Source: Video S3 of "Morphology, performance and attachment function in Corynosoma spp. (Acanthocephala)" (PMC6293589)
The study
The authors compare body shape and muscle arrangement in 13 species of Corynosoma, spiny-bodied acanthocephalan worms that attach to the gut of marine mammals, and film live cystacanths (sexually immature larvae with adult morphology) of two species to link muscles to movement.

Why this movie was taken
It is one of three movies of C. australe cystacanths, taken from the mesenteries of Argentine hake, showing examples of proboscis evagination-invagination cycles. The live, detached worm lies in a Petri dish with 0.9% saline and is filmed through a stereomicroscope (20-40x) in transmitted light. There is no stain or marker; internal parts are seen by transparency. The body is pipe-shaped, with an inflated, ventrally bent foretrunk and a hindtrunk behind it; the proboscis is at the foretrunk end. Single panel. No clock or scale bar is visible in the frames supplied; the frame interval and the worm's sex are not stated, and many frames are repeats.

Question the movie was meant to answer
How do the proboscis, foretrunk and hindtrunk of a live worm change shape and position as it moves, and how are these changes related in time?

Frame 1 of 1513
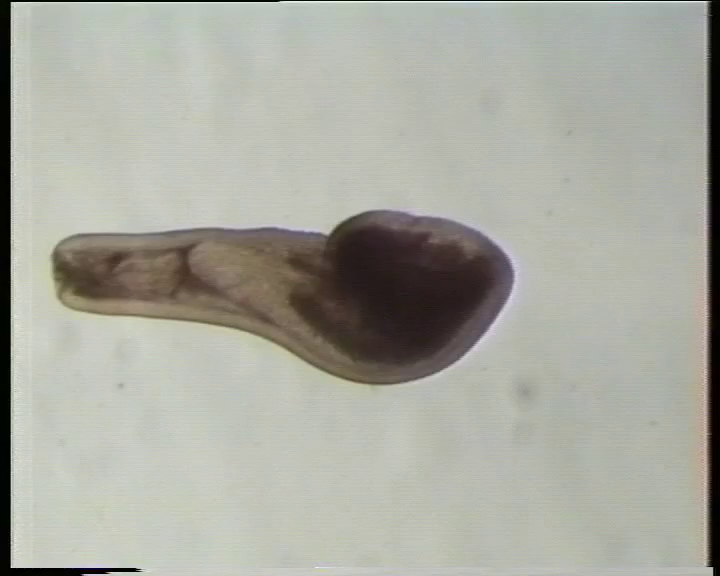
Corynosoma australe is a gutless worm that takes up food through a syncytial tegument, so much of its body is devoted to holding on to the host intestine. In acanthocephalans generally, a hooked proboscis is driven out hydraulically when its muscular receptacle contracts on the fluid inside, and retractor muscles turn it back in. The paired lemnisci are thought to take up displaced fluid. In Corynosoma, the spiny, inflated foretrunk acts as a second holdfast, and body-wall muscles can bend the trunk ventrally to press it against the gut. With no host tissue to grip here, the movie can show how proboscis, foretrunk and hindtrunk move relative to one another.

The worm starts with its proboscis withdrawn: no hooked cylinder projects from the swollen foretrunk. The foretrunk holds a dense, opaque mass, probably the receptacle with its inverted proboscis, the lemnisci and associated muscle packed together, though transmitted light cannot separate them. A deep cleft where foretrunk meets hindtrunk suggests a ventral fold on that side, opposite the smoothly convex, presumably dorsal, wall. The hindtrunk is extended, slender and blunt-ended, with pale compartments separated by darker strands, possibly immature reproductive organs and their supports. One frame cannot tell whether this posture is rest or part of a contraction.

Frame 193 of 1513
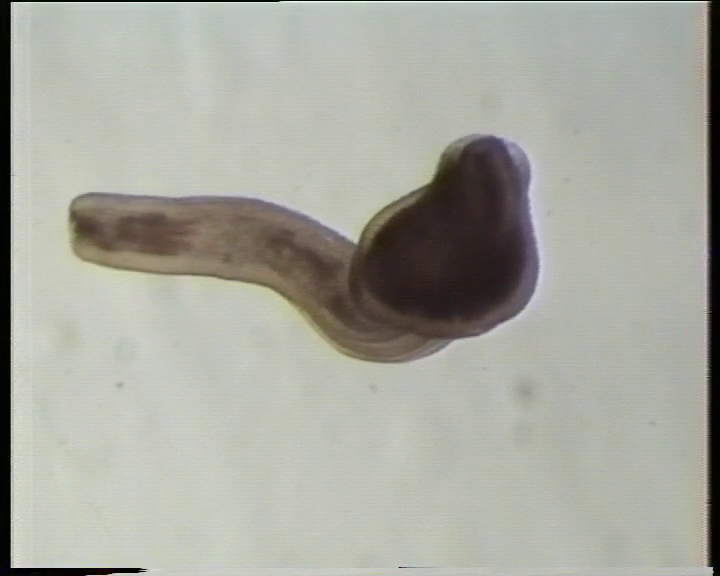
The worm moves from small reshaping of its foretrunk to a strong bend of the whole front end, but no hooked proboscis is out yet. Early on, the foretrunk tip slowly draws out to a blunt point as the dense contents shift into it, while the hindtrunk barely changes. The foretrunk then quickly becomes a rounded, evenly dark ball overlapping the hindtrunk, either through contraction or because it swings toward or away from the viewer.

Now its front end stands nearly perpendicular to the hindtrunk as a knob with a dark core and pale shoulders. The core is probably the receptacle with the still-inverted proboscis, pushed forward by trunk-wall contraction and fluid pressure, though a partly everted neck is possible. The bend is toward the earlier cleft, fitting ventral flexion. The hindtrunk curves near its junction with the foretrunk, where its wall shows folds, and its pale compartments are lost from view, suggesting that the trunk also twisted. Foretrunk bending thus precedes any visible proboscis eversion.

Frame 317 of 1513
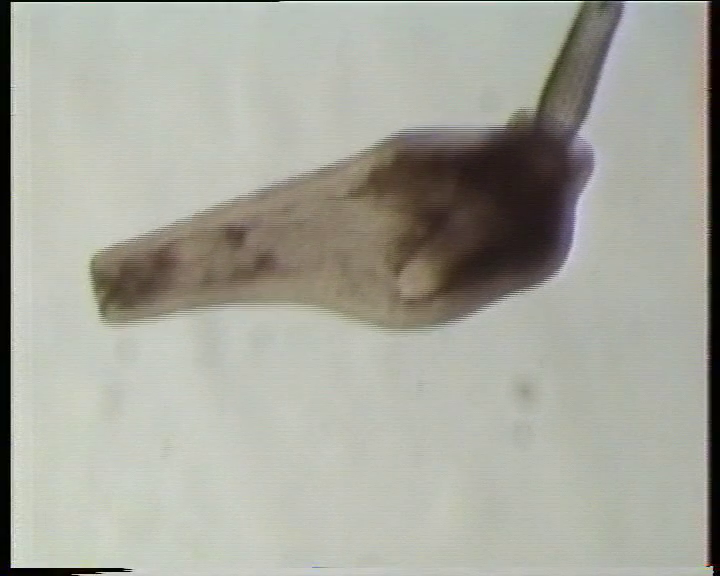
The worm everts its proboscis while the foretrunk is still folded, then opens out its trunk. The hooked cylinder first emerges with a dark core in its distal part, probably tip wall not yet turned out; soon it is longer and pale almost throughout, with hooks along its length, as expected of an organ that rolls out from base to tip under receptacle pressure. A pale collar remains around its base, probably neck or anterior foretrunk wall, and no long neck stands out beyond it.

The foretrunk then unfolds into a broad cone continuous with the hindtrunk, probably as ventral flexors relax and body fluid redistributes. The earlier dark ball therefore owed some of its opacity to overlapping tissue. Much dark material remains, so the inverted proboscis was not its main component; lemnisci are plausible. An oblique pale-ended tube inside is probably the receptacle, with fine strands behind that may be retractors.

The extended posture then barely changes for about 40 frames, until the trunk shifts and the proboscis tilts more upright. Without a clock this hold cannot be put in seconds.

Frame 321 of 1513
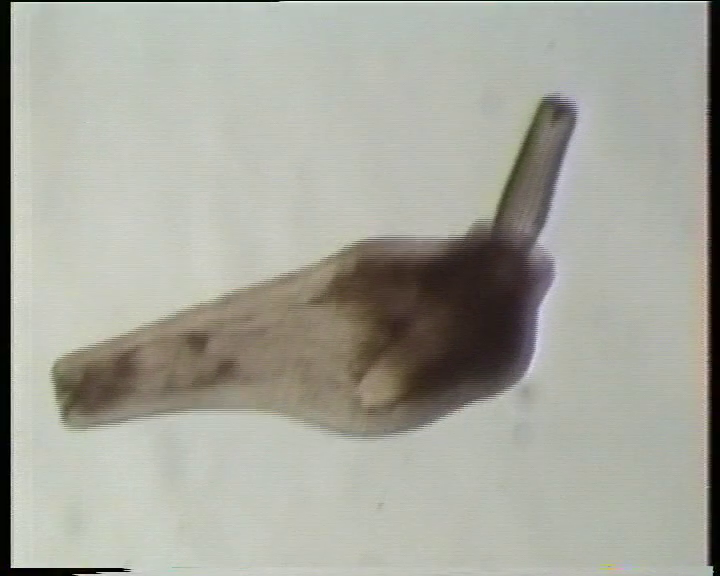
The worm holds its proboscis out and its trunk extended, with no clear active movement. Proboscis, foretrunk, hindtrunk and the pale-ended tube inside all shift together without changing their relative angles, and a fine speck in the saline moves almost equally, so the dish was probably repositioned. The trunk shift I noted just before may therefore have been partly passive too.

The whole proboscis is now in view as a straight, nearly parallel-sided cylinder, suggesting that internal fluid is keeping it turgid. A small dark notch at its tip could be a last pocket of wall still inverted, or simply apical hooks and tissue overlapping, so full eversion is not certain. The presumed receptacle slants up toward the proboscis base at a somewhat different angle, as would be expected if the worm bends at the neck. Its stable position, like the wide foretrunk, gives no sign that retraction has begun.

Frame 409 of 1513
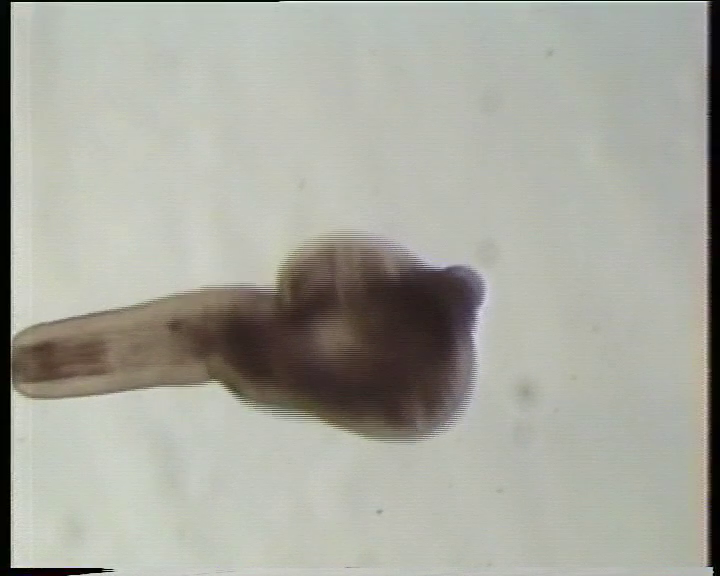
The worm completes an invagination and then starts bending its foretrunk again. The hooked proboscis first shortens slightly while the dark core at its tip deepens, so the notch I left open earlier may have been the start of inversion. It then collapses quickly to a dark stub and disappears, as expected if retractors pull the wall in from the tip.

The presumed receptacle moves back with it, its pale end shifting from the foretrunk to the hindtrunk junction, probably drawn by receptacle retractors. Meanwhile the broad rear of the trunk narrows and the foretrunk swells into a rounded bulb with a clear wall around dark, fringed contents. Hindtrunk contraction probably pushes body fluid forward, although some of the roundness could come from rotation.

Finally the foretrunk folds, with a bulge beside the hindtrunk and a dark knob at its front, resembling the posture before the first eversion. No hooks are visible, so a second eversion has not clearly begun. Specks in the saline stay nearly still, so this is active movement.

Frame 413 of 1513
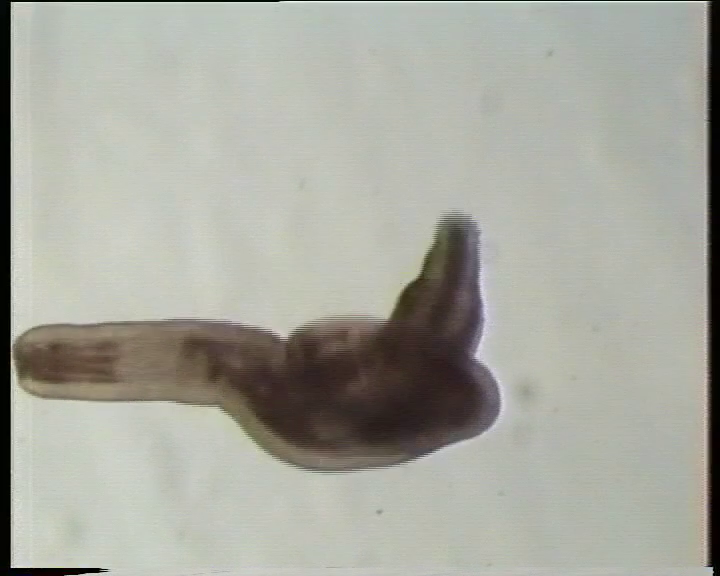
The worm drives its proboscis out a second time, again with the foretrunk still folded, so the bend-then-evert order has now been repeated. The knob at the front is replaced within a few frames by a long, tapering projection standing almost perpendicular to the hindtrunk, while specks in the saline stay put. It rises on the same side as the sharp cleft between foretrunk and hindtrunk, which fits ventral flexion aiming the proboscis ventrally; on a host, that could direct the hooks into the gut wall.

Its stepped outline suggests a narrow proboscis on a broad conical neck. A dark core running along it is probably wall still to be rolled out, with retractors attached, so eversion may be incomplete, and individual hooks are not resolved.

As the proboscis emerges, the foretrunk bulge beside the hindtrunk sinks and the opposite wall bows out. Contraction and shifting body fluid could explain both, though foretrunk rotation may contribute. The hindtrunk's tip stays in place, its main movement being a bend near the junction.

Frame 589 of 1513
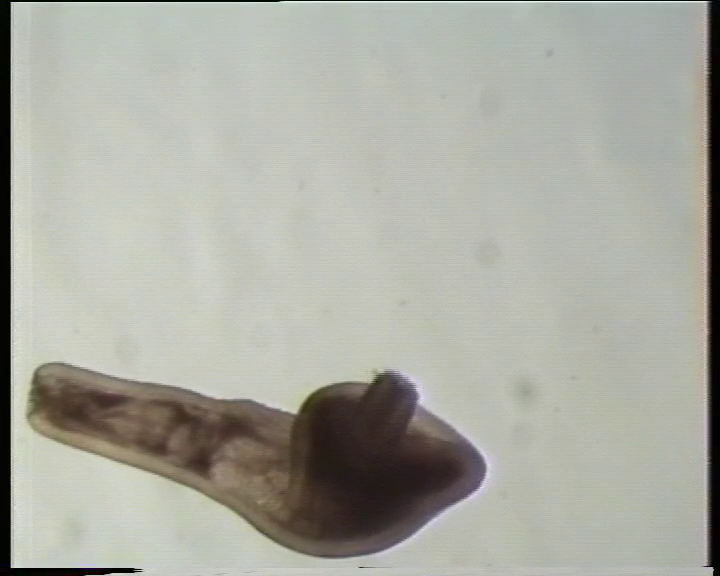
The worm finishes its second eversion, partly opens its trunk, then withdraws its neck before its proboscis. The dark core seen before clears as the proboscis becomes a long, pale, hooked cylinder on a conical neck, so the stepped outline was indeed proboscis plus neck. With the hooks out, the sharp cleft disappears, the trunk behind broadens, and the proboscis swings from about 90° to about 40° off the hindtrunk's line. The foretrunk does not become a cone as in the first cycle: it remains an oblique dark lobe on either side of the neck, probably a flattened disc seen edge-on that could press its spines against a host gut. Fine strands reach toward it and may be muscles that shape it.

The neck then sinks into a foretrunk that rounds up and darkens, while the hooked proboscis still projects and swings back toward a steeper angle. Neck retractors thus probably act separately from those that invert the proboscis. Last, the foretrunk draws back into lobes, and a dark patch at the proboscis tip deepens as it shortens to a stub, as expected if the tip wall is being pulled in. Specks stay still, so these swings are active.

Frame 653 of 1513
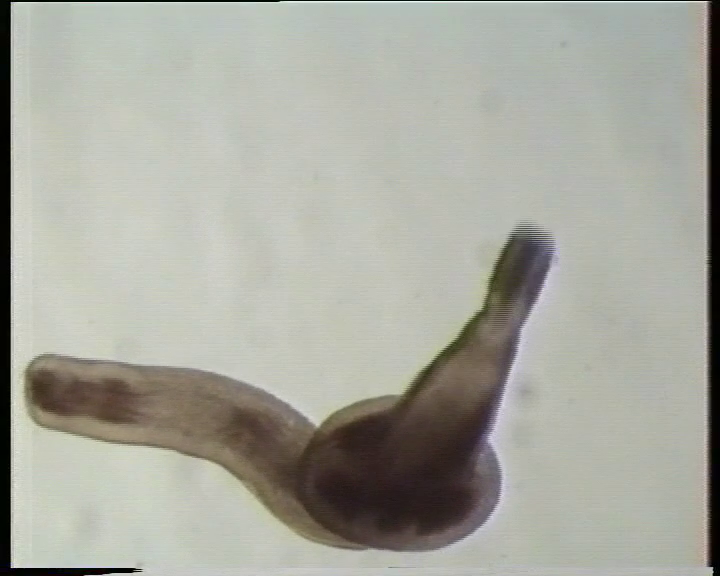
The worm withdraws its proboscis completely, then everts it a third time from a folded foretrunk. The dark stub vanishes, so inversion had indeed begun. With no hooks out, the foretrunk gradually rounds from a pointed lobe into an oval with a clear rim, and the hindtrunk bends near the junction. This reshaping probably builds pressure or sets the direction of thrust, though rotation may add to the roundness.

Eversion is then much faster. A dark-cored cone emerges first, probably the neck carrying the still-inverted proboscis. It lengthens and pales as a narrow proboscis appears beyond it, with dark material still inside and the tip blurred by motion. The neck thus leads here as it did in withdrawal, so one movement is not simply the other reversed.

A dark mass in the hindtrunk shifts toward the foretrunk meanwhile, perhaps receptacle-associated tissue drawn forward or contents displaced by contraction. The oval foretrunk now encircles the neck base, supporting the disc interpretation.

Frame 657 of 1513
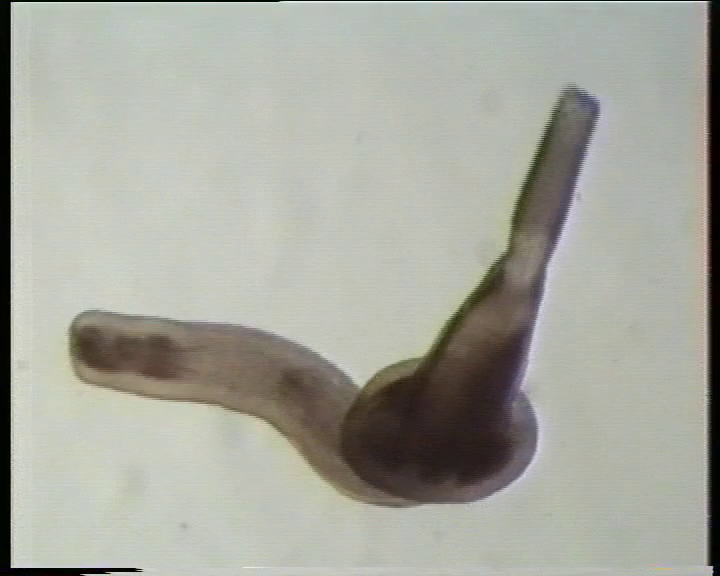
The worm now rolls out most of its remaining proboscis on a neck that was already in place. The proboscis roughly doubles in length, with most of the gain in the first step, while the conical neck lengthens only slightly. Its dark contents clear from base toward tip, leaving a nearly parallel-sided, pale tube. This fits the inverted wall being pushed out by receptacle pressure. The blunt tip is still dark, so a last inverted pocket may remain, although crowded apical hooks could look the same.

The foretrunk disc and hindtrunk curve keep their shape, so trunk bending has paused during the fast thrust. Dark tissue extends a little further up the neck, and the hindtrunk's dark patch becomes more compact, perhaps as internal contents are drawn or pressed forward.

The worm's overall shift is probably dish movement, since a fine speck moves with it. Blurred spots stay fixed, probably on the optics, so their stillness cannot prove active movement.

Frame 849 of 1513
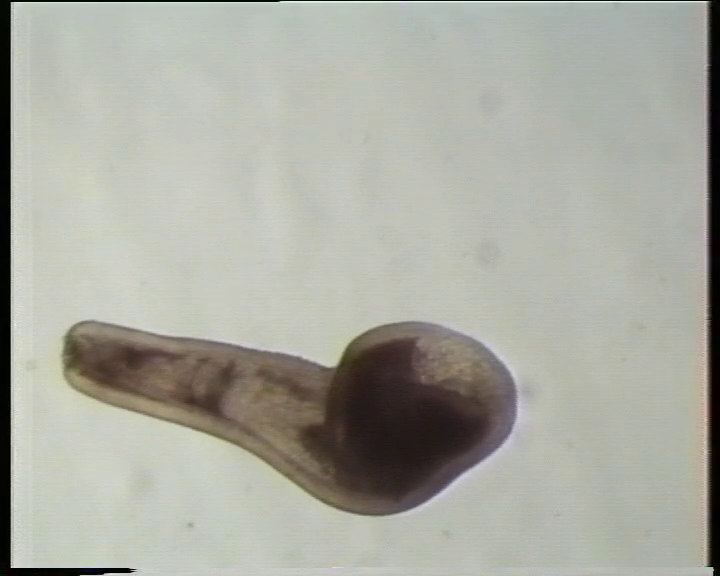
The worm completes its third eversion, opens its trunk, then withdraws neck first again. The proboscis tip becomes rounded and the tube stays pale, so the dark tip noted before was probably a last inverted pocket. The bend at first deepens while foretrunk wall is drawn into the conical neck, whose edge bears fine points like trunk spines; what I call the neck therefore probably includes anterior foretrunk, as C. australe's own neck is short (PMC5628790). The trunk then rolls about its axis, with pale compartments reappearing in the hindtrunk, and the bend opens with the hooks still out, leaving an oblique disc.

The neck next sinks into the foretrunk, strengthening the case for separate neck retractors. As it does, the proboscis swings from about 65° to about 105° off the hindtrunk's line, then back. Only afterwards does a dark notch appear at its tip and deepen as it shortens, so tip inversion follows neck withdrawal; then it disappears.

Finally the foretrunk rounds from a pointed lobe into a bulb. A pale pocket widens between its wall and dark contents, probably body fluid collecting as the contents are pulled back, possibly priming another eversion.

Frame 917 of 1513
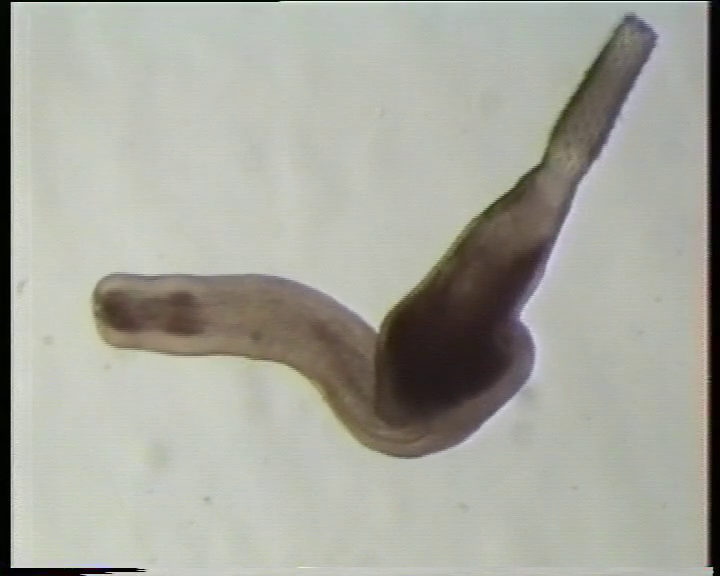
The worm spends about half of this interval reloading, then everts its proboscis a fourth time, again from a folded foretrunk. While no hooks are out, the dark contents spread through the foretrunk until the pale pocket almost disappears, and the bulb becomes an oval with an even rim. The pocket I suggested was priming fluid thus closes before the thrust; the contents may be swelling lemnisci or tissue pressed forward by the hindtrunk, though rotation could also hide it. The hindtrunk bends near the junction meanwhile, and its dark strands rearrange.

The neck again leads as a dark-cored cone, followed by a short, dark-tipped proboscis that lengthens into a pale, hooked cylinder. Its squared tip may still hold some inverted wall.

During the thrust, dark tissue extends into the neck base as the foretrunk rim on the hindtrunk side thins and merges with the neck's outline. Foretrunk wall and contents are probably being drawn or pushed forward, while the junction bends more sharply.

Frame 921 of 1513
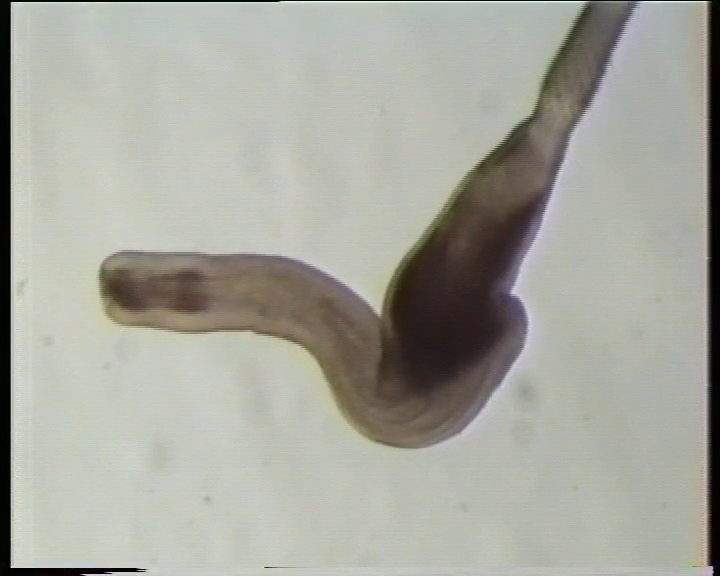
The worm keeps its fourth eversion out while the foretrunk and neck stretch a little further forward and swing slightly more upright. The proboscis base advances more than the bend behind it or the hindtrunk tip, so passive drift cannot account for the whole movement. The dark foretrunk contents move forward too: their rear edge lifts away from the bend and leaves a wider pale space crossed by curved strands that follow the trunk wall. The strands may be retractors or longitudinal muscles paid out as the receptacle and lemnisci move forward, with body fluid filling the space behind. A slight roll could also expose them.

The junction bends into a rounder U while the rest of the hindtrunk keeps its shape, its two dark patches near the tip about equally spaced. Ventral flexion thus seems to continue after the fast thrust. The proboscis tip has left the view, so whether its last wall has turned out stays open; the visible base remains pale and hooked, with no sign of retraction.

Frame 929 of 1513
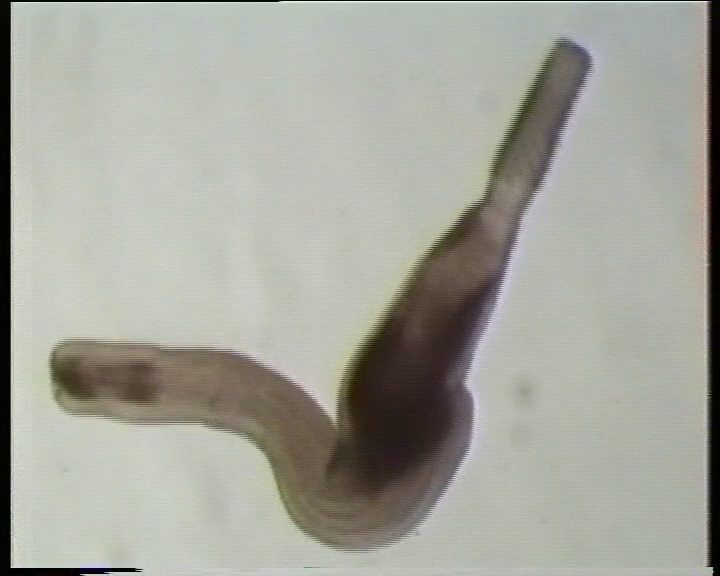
The worm holds its fourth eversion, with only a slight further stretch. Most of its large shift is dish repositioning, since fine specks in the saline move with it by nearly the same amount. Relative to those specks, however, the proboscis base still advances a little while the bottom of the bend stays almost in place, and the hindtrunk tip lifts slightly, so the U deepens. Foretrunk extension and ventral flexion are probably continuing weakly, though a small roll could add to this.

The whole proboscis is back in view as a straight, pale cylinder with a squared end and no obvious dark core, so eversion is complete or nearly so; only a thin dark tip rim, perhaps crowded apical hooks, leaves doubt. Its straightness suggests the receptacle is still keeping it turgid. The dark foretrunk contents and the pale, strand-crossed space behind them keep nearly the same arrangement, so the forward shift of the contents has largely stopped, and neither neck nor proboscis has begun to withdraw.

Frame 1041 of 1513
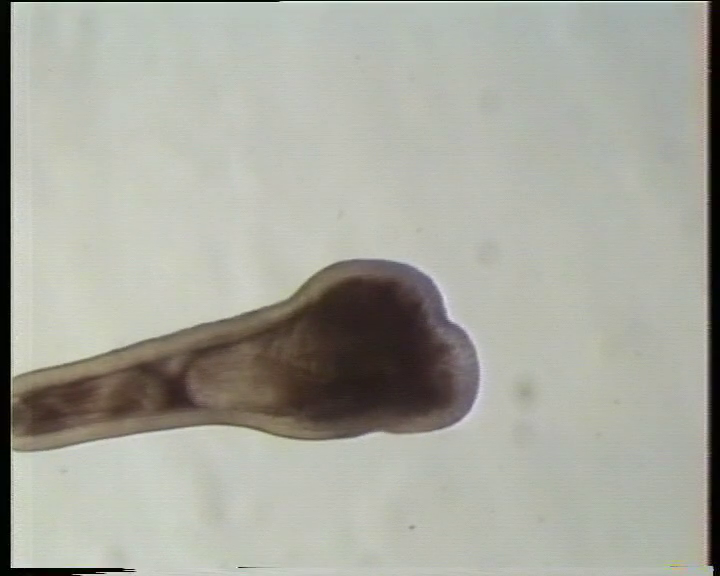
The worm relaxes its ventral bend while the proboscis is still fully out, then withdraws neck first for a third time. The U at the junction opens until foretrunk and hindtrunk are nearly in line, as in earlier cycles, so holding the hooks out does not require continued trunk flexion. The neck then sinks into a wrinkling foretrunk, which quickly rounds into a dark bulb, while the proboscis swings back toward a steeper angle, again as the neck goes in.

The proboscis next shortens at its base, where a collar of neck or foretrunk wall closes over it, while the tip is still rounded and pale. Only when about half its length is left outside does a dark patch appear at the tip and extend into a core, so the tip does invert, but later than in the first withdrawal.

Meanwhile the strand-crossed space behind the contents disappears and a pale, rounded body takes its place at the junction. It is probably the receptacle's rear end, drawn back by shortening retractors. With no hooks left outside, the foretrunk becomes a lobed bulb with a clear rim, again ready to be reshaped.

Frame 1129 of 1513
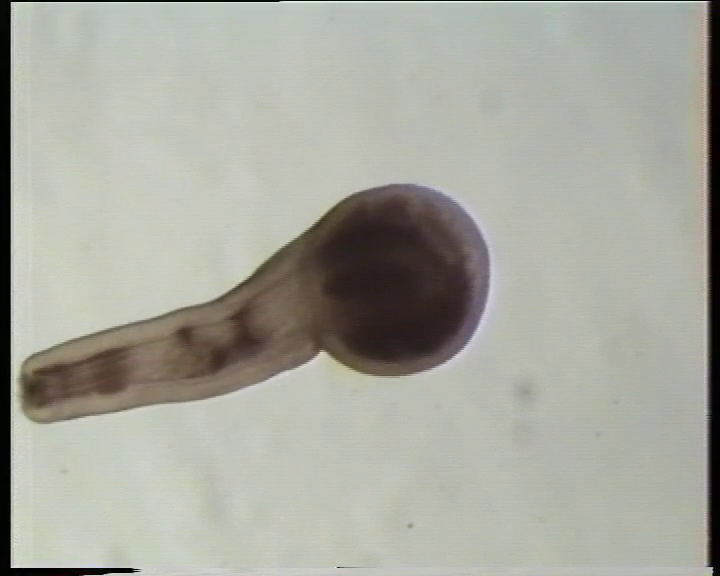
The worm reloads with its proboscis still withdrawn, and its trunk probably rolls about its long axis as it does so. The foretrunk passes from a lopsided, notched bulb through a broad, nearly symmetrical dome, and the cleft then re-forms on the side opposite the one it occupied in the earlier cycles. The dome is thus probably a dorsal or ventral view of the foretrunk disc, and some of its apparent inflation comes from the change of view, though body fluid moving forward could add to it. Specks stay still while the hindtrunk tip is drawn forward, so the movement is active.

In this view the dark contents separate into two side masses, plausibly the paired lemnisci, and a central finger running back toward the pale receptacle-like body. That finger could be the inverted proboscis inside its receptacle, though overlapping tissue is possible. Fine strands radiate from the contents to the front wall, perhaps muscles that shape the disc. The pale pocket I earlier took for fluid therefore probably contains strands too.

After a brief hold, the pale zone closes as the dome becomes a compact ball and the junction cleft sharpens, fitting renewed ventral flexion. No hooks are out.

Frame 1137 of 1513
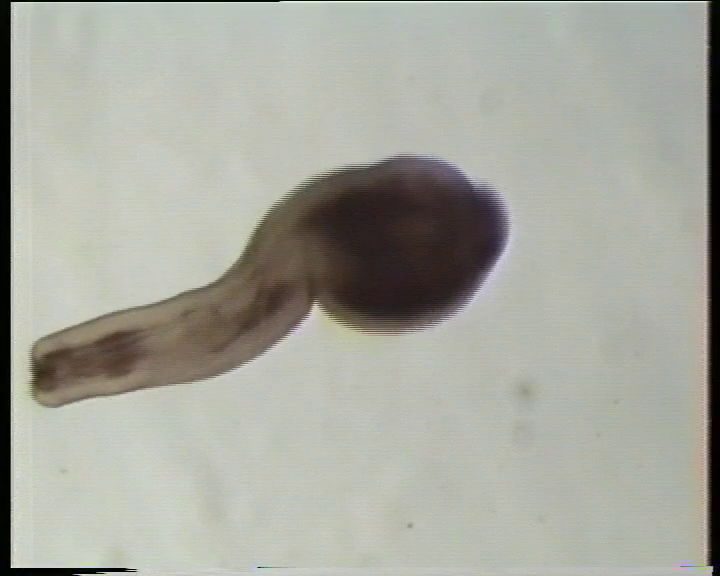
The worm appears to start its fifth eversion, again from a folded foretrunk and with the neck, not the hooked proboscis, leading. The dark foretrunk contents first close the clear rim at the front. The front wall then flattens into an angle, and finally a dark knob pushes out beyond it, separated from the rounded wall by a notch. It is probably the neck with the inverted proboscis inside, as in earlier dark-cored cones; no hooks are visible, so a wrinkle of foretrunk wall is still possible.

The movement accelerates, with little change at first and motion-blurred outlines at the end. Meanwhile the whole foretrunk lifts, the wall opposite the cleft bows out and the hindtrunk curves near the junction, while its tip moves much less. The separate dark patches just behind the junction draw into one oblique streak pointing forward, probably as internal contents or strands are pulled or pressed ahead. Trunk bending and the first thrust therefore overlap here, so the bend-then-evert order is not strictly stepwise.

